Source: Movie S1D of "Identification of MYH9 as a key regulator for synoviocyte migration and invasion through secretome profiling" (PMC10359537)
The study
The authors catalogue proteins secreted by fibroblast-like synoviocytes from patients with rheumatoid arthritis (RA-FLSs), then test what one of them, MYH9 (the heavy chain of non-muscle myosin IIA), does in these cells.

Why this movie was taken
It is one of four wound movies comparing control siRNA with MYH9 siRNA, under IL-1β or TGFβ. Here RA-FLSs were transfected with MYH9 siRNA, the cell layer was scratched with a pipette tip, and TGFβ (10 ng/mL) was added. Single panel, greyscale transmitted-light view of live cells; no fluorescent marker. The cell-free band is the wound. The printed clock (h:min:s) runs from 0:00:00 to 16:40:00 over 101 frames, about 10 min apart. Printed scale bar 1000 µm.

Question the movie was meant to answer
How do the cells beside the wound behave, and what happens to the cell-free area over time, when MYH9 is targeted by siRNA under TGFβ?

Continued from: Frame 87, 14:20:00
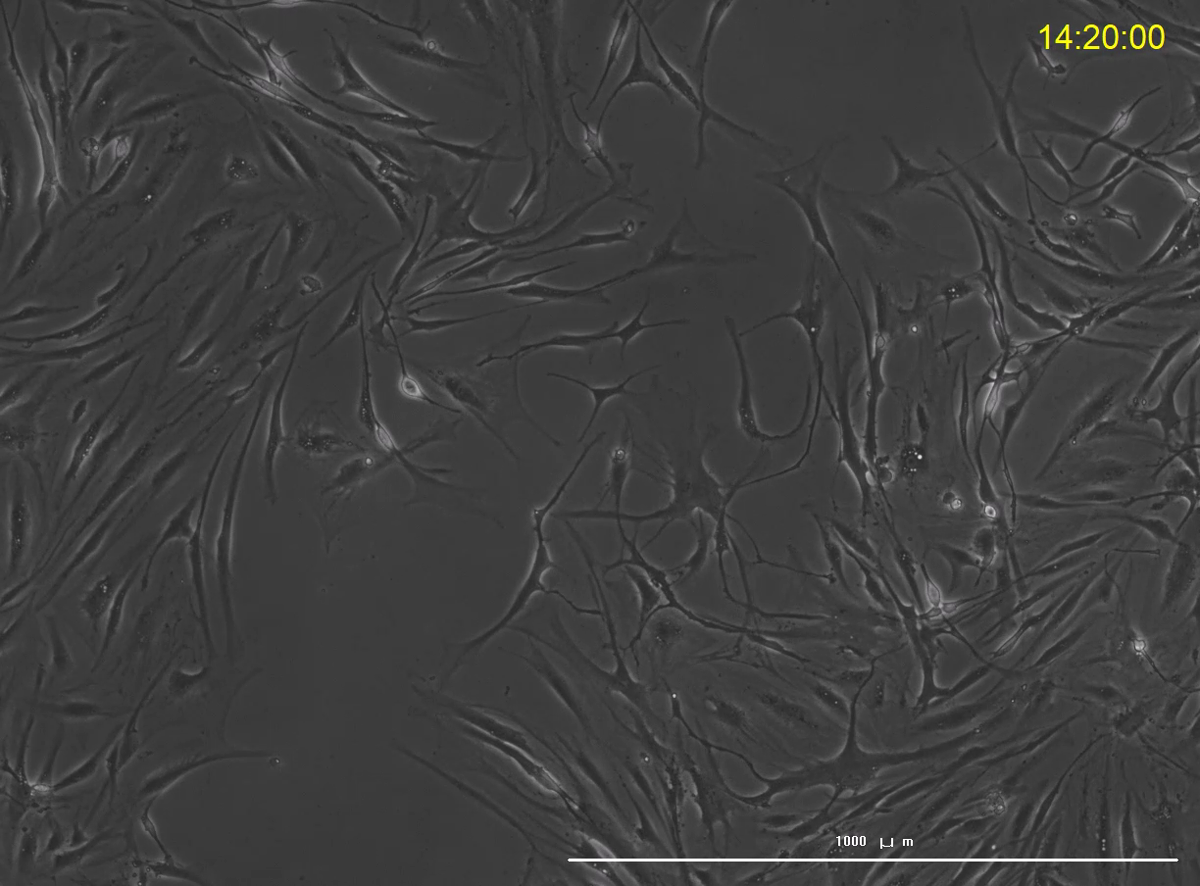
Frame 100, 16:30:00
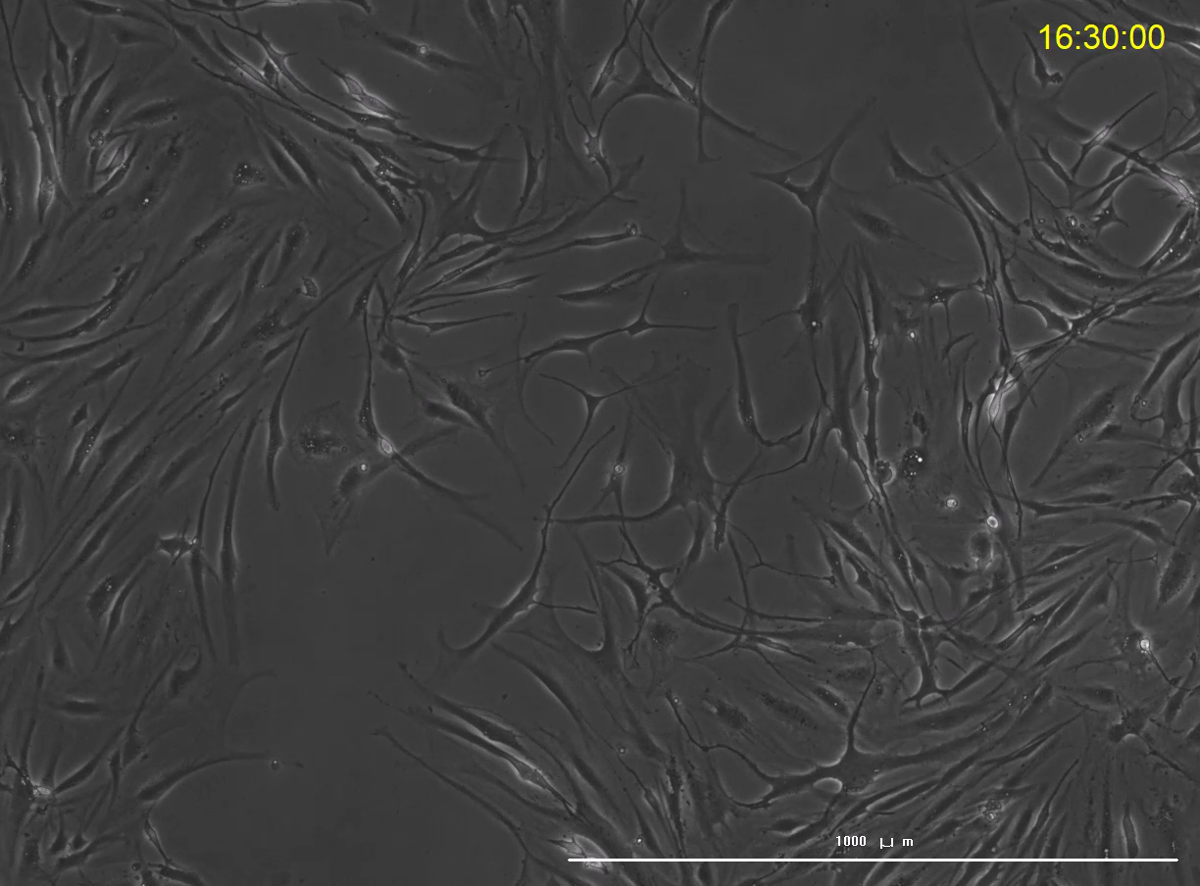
The fibroblasts keep adding cells and processes to the bridged middle of the wound, but near the end of the recording they have not closed the area below. The rounded left-edge spindle cleaves in two by 14:40 and its daughters spread from 15:00 into two cells joined only by a thin strand, so this is a division that delivers a new cell to the wound margin. Two more left-side cells round up and cleave, at 15:50 and 16:00, and their paired daughters are elongating or flattening by 16:30. In the right-hand layer, a neighbour of the earlier dividing cell splits at 14:30, and a cell among the lower-right spindles is two-lobed by 16:00. Furrowing thus remains efficient, powered by residual myosin IIA or by IIB.

Just below, a left-edge cell narrows its fan into a process reaching about 50 µm further, almost to the X-shaped cell. The opposing fan-tipped spindle, by contrast, splits its fan into diverging arms, one about 90 µm long and pointing along the wound. Protrusions are therefore reshaped without consistent crossing, which fits weak contractile coordination but also sparse fibroblasts.

The lower-right spindles gain roughly 40–50 µm while the lower left edge stays put.

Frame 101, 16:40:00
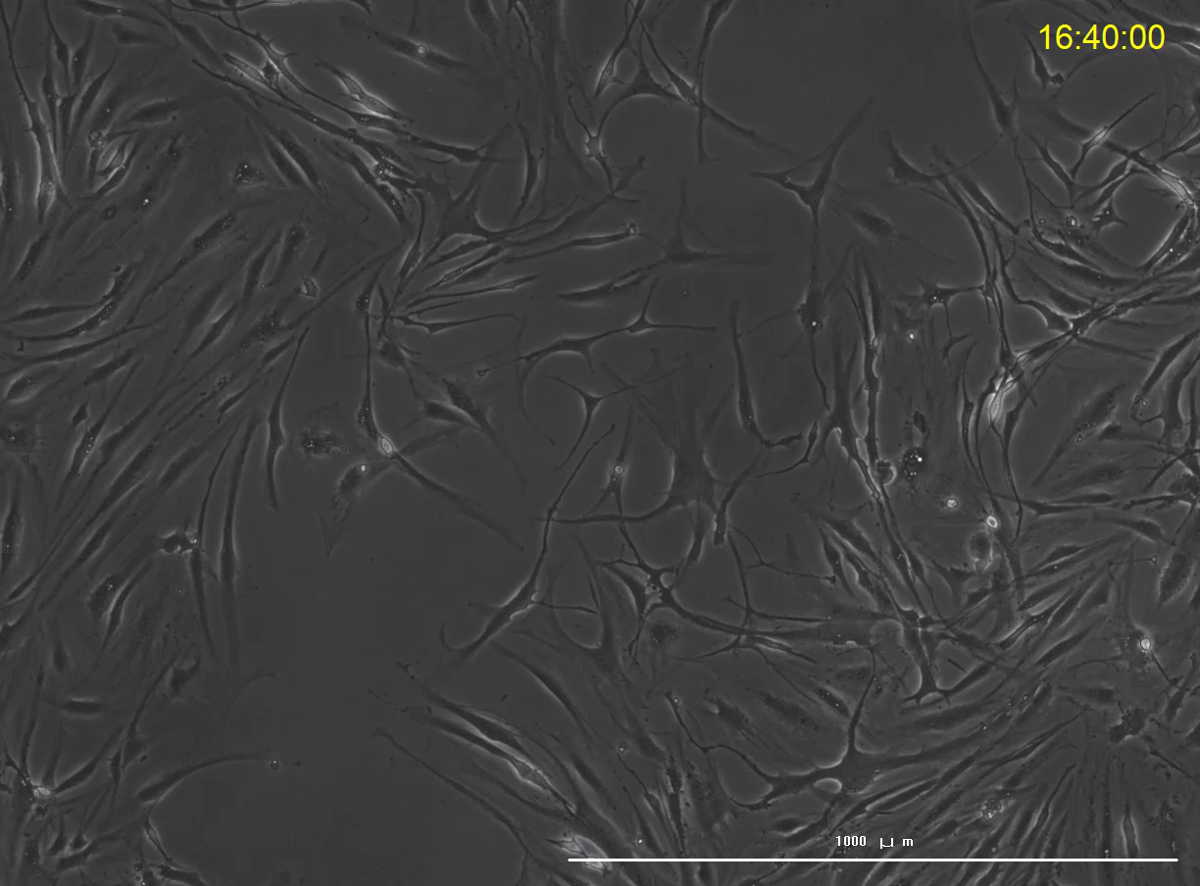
The fibroblasts make no clear advance in these last 10 min: the bridging cells keep their contacts and branched shapes, the left-edge process still stops just short of the X-shaped cell, and the layer behind the right-hand edge barely changes. At tip speeds of tens of µm/h, only a few µm of movement would be expected, so this does not show that migration has stopped.

The recording therefore ends with incomplete repair. About half of the original cell-free area is still bare. Individual arms and new daughter cells span the middle, with bare substrate between them, while the lower wound stays open beside a left edge that hardly moved. Protrusion, retraction and division all continued under TGFβ, and the lower-right spindles and the X-shaped cell carried their bodies well beyond the old edge, so traction was not lost. Slow closure would fit partly weakened myosin IIA function, with residual IIA or IIB probably supporting furrowing and retraction. Knockdown itself is not visible here, so how deeply these cells were depleted stays unknown.

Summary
RA synovial fibroblasts repair this scratch as individual mesenchymal cells: actin pushes out processes, and myosin II-dependent traction and retraction then bring the body and tail along. At 0:00 the wound was mostly 480–590 µm across, wider near the bottom left. Border cells mainly protruded until about 3:30, when roughly 93% of the gap was still bare, and body movement became clear between 5:40 and 7:50. A leading left-side fibroblast rounded by 9:00 and divided; two respread daughters lay in the gap by 12:10. By 14:20 processes and daughters bridged the middle. At 16:40 bare areas remained above and below the bridge, and about half of the original gap (40–58%, depending on how faint processes are counted) was uncovered.

Movement was uneven. On the lower right, spindle tips ended about 300–350 µm beyond the original edge, roughly 20 µm/h, and several bodies followed; the X-shaped cell also travelled far. The lower left edge hardly advanced apart from one long process. At least 16 fibroblasts divided in view, from 3:00 onward, with furrows forming within about 10 min. Traction, furrowing and retraction all persisted, probably through residual IIA or IIB.

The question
Under TGFβ with MYH9 siRNA, border fibroblasts extend branched processes, migrate individually and sometimes divide. They shrink the cell-free area unevenly without closing it in 16:40. The frames at 0:00, 10:00 and 16:40 show this best. In the movie taken by file order as control siRNA with TGFβ, cells filled most of the gap: only about 18% (13–23%) stayed bare, against about 51% here. Averaged along the wound, both edges together filled about 405 µm there and 290 µm here. The difference is already present at 3:30 (82% bare against 93%). So closure is slower here, in the direction expected if MYH9 helps migration. The pair under IL-1β, also assigned by file order, differs the same way (about 37% against 57% bare). The limits are real: I compared one field each, the TGFβ control wound began narrower (median about 460 against 560 µm), labels rest on file order, and knockdown is not visible.

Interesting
1. Division is ordinary in this layer and does not fail. Rounded cells cleave and respread on both sides and, once, inside the wound (9:00–12:10), where the daughters help form the bridge. Control fibroblasts also divide inside their gap. Division may therefore partly mask a migration defect, and these cells keep enough myosin II for furrowing. I am confident of the divisions, less so of their share in closure. Test: track cells with a nuclear marker, with and without a proliferation block, in both siRNA groups.

2. Edge orientation may set the pace. Lower-left spindles lie mostly along the wound and barely advance, whereas lower-right spindles come to point into it and move far. The asymmetry is clear; its cause is a guess, and density or scratch damage could explain it. Test: scratch pre-aligned layers parallel or perpendicular to the cells and measure advance.

3. Many arms are not a reliable sign of MYH9 loss here. In other cells, removing myosin IIA gives branched shapes and long trailing extensions, and extra IIB does not compensate (PMC8391736). Yet control fibroblasts inside their own gap also become star-shaped with concave edges, so sparse spreading alone may produce this. Any difference in number or lifetime of arms remains to be measured. Test: count arms and their lifetimes in both siRNA groups, stain each cell for IIA and IIB, and rescue with siRNA-resistant MYH9.

